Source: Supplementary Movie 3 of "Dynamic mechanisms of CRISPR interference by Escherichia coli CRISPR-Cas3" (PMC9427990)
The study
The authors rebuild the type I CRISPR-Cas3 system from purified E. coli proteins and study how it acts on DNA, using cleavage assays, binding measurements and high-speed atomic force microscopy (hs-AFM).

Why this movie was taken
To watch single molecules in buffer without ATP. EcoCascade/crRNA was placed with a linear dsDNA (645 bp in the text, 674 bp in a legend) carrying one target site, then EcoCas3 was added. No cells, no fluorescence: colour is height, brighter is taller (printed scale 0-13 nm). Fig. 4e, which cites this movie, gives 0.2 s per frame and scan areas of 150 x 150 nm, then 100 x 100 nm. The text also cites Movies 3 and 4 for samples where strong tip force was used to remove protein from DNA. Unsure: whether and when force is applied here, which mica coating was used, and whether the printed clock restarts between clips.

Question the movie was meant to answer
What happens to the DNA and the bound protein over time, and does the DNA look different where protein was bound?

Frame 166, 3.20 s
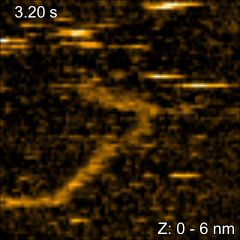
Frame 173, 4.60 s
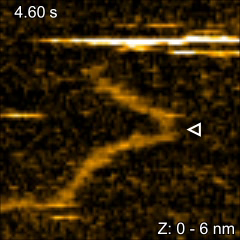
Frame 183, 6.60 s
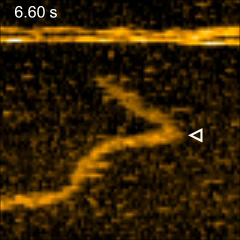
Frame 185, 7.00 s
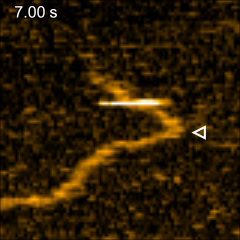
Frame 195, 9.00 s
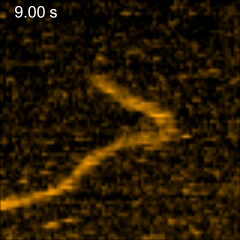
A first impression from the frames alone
Two corners 8-10 nm apart, close to the length of a Cascade R-loop: possible retained bubble or crRNA-DNA hybrid. Seen: the apex alternates between one point and a blunt end with two corners about 8-10 nm apart (3.2-3.6, 4.60, 5.0, 6.4-6.8, 9.00 s). Established: the Cascade target is about 32 bp, or roughly 11 nm as duplex. Inference: the corners may be the two junctions of the former R-loop. Stripping the protein could leave the crRNA paired to the DNA as a short stiff segment between two flexible joints, or an unpaired stretch. A single nick would predict only one pivot. Movement between scan lines could mimic two corners.

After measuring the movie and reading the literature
DNA fold is rounded, not clearly two-cornered
After the CRISPR proteins leave one DNA molecule, the fold left behind is often blunt (17 of 31 measured frames), but its shape fits a rounded bend better than a permanent stiff segment with two corners, and what makes the DNA bend there was not tested.

When Cascade and Cas3 leave their target, does the DNA keep a trace of the R-loop? The first reader saw two corners 8-10 nm apart and suggested a retained crRNA-DNA hybrid or bubble. The tests that would identify hybrid, bubble or nick cannot be run on a movie, so the cause stays open.

What is seen concerns one molecule. In 17 of 31 usable frames the fold is blunter than the threshold set by simulated straight-armed sharp hinges. The reader's spacing holds in the reader's own frames: 7 of 7 that could be fitted give 7.3-11.3 nm. It does not hold generally: only 7 of 31 frames fall in 8-10 nm, the range is 4.0-12.6 nm, and no two-state pattern was found.

I compared the folds with simulations of the same angle. A stiff 10.5 nm link should look blunt in nearly every frame and should beat a smooth arc in 83-94%. The movie shows 17 and 7 of 31. A single sharp hinge with curved arms reproduces the spread of spacing, but not the fitted radius: 0.1 nm against 4.4 nm observed. A rounded bend of about 5 nm radius comes nearest, at 4.5 nm, although it yields fewer clear two-corner frames (6%) than seen (23%). A permanent stiff link is disfavoured; a link bent only at times is not excluded.

The fold is probably at the target: its distance from the long end is 0.59-0.72 of the bare length in five frames, against 67% for Cascade. The short arm is about 45 nm shorter than expected, which is unexplained.

Movie 4 does not repeat the rounding; over 38 frames its site prefers a sharp vertex, though debris and averaging intrude. Supplementary Fig. 17 shows pointed and rounded ends on singly nicked DNA, so one nick need not give one point. Supplementary Fig. 18d shows a blunt two-cornered end after stripping Cascade alone; it speaks against needing a nick, not against a retained R-loop.

The paper reports the bend and uses reduced height, not shape, as evidence for the nick, after a reviewer noted that kinks have many causes. Here the dip is weak, 0.91 of the arms. AFM work on bare DNA finds bends below 7 nm limited by helix width.

I conclude that the fold is a rounded bend (about 75%), perhaps at a nick (45%) or a softened stretch (25%). A retained stiff hybrid is unlikely (7%). Interest is low.

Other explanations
1. Retained crRNA-DNA hybrid as a stiff ~11 nm link: about 7%. For: 7 of 7 fitted reader frames at 7.3-11.3 nm; fitted radius also fits a link. Against: a permanently bent link should exceed gain 18 in nearly all frames (100% simulated, 17 of 31 seen) and beat the arc in 83-94% (7 of 31 seen). A link bent only at times, or with one joint straight, was not simulated and is not excluded. crRNA probably leaves with its protein (inference).
2. Softened stretch (bubble, gap, fraying): about 25%. For: rounded several-nm bend; slight height dip. Against: complementary strands should re-pair quickly (established knowledge); not separable from a nick here.
3. Single sharp hinge with curved arms and no further rounding: about 15%, including scan blur. For: it gives the observed spread of spacing (9.6 nm, 5.2-15.1) and gain. Against: it gives fitted radius 0.1 nm, not 4.4, and corner-against-arc scores of 10-14, not 4.5.
4. Adsorption holding intact DNA in a bend: the remainder. Supplementary Fig. 18d, one Cascade-only stripped molecule, has a blunt end with two corners 16-18 nm apart by eye, no Cas3 and no height dip. It shows that bluntness needs no nick, but Cascade was bound there too, so it does not exclude a retained R-loop. Supplementary Fig. 17 shows pointed and rounded ends on singly nicked DNA (4 example images, by eye).

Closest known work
Nearest opened paper: PMC9427990 (source). Same molecule, bend and nick-like site; left as new is only the width and rounding of this one fold, too weak to claim as a discovery.
PMC4267637 (opened): AFM of DNA in solution; below 7 nm measured bends are limited by helix width. Same measurement limit; no protein or R-loop.
PMC9758054 (opened): RNA polymerase rezips the bubble and removes dCas9 or dCas12a; different effector and removal.
PMC4288178 (opened): E. coli Cascade R-loop mapped with protein present; no naked hybrid in the passages read.
PMC11220639 (opened): nicked DNA bent by T4 ligase; protein-bound.
PMC12109412 (abstract only): short hybrid duplex bends more easily than DNA.
PMC5681550 (search opening only): HS-AFM of Cas9.

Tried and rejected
My first draft said that a single hinge with curved arms explained everything, and called the finding an artefact. The angle-matched simulations went against that: a sharp hinge does not give the observed fitted radius, so the claim was withdrawn. The draft also compared the corner advantage only with 78 from unmatched simulations; straight-armed links give 12.7 and matched links 34-47. Straight-arm simulations alone had seemed to exclude a hinge; curved arms removed that on gain. Bare-bend controls in the 150 nm scan failed: the apex finder jumped and angles ran from 29 to 166 degrees. Frames 151, 153-154, 159-163, 165-166, 179, 183, 185, 189 and 193 were excluded. Unexplained: the short arm shows about 31 nm in the zoom and 25-36 nm earlier, against about 77 nm expected.

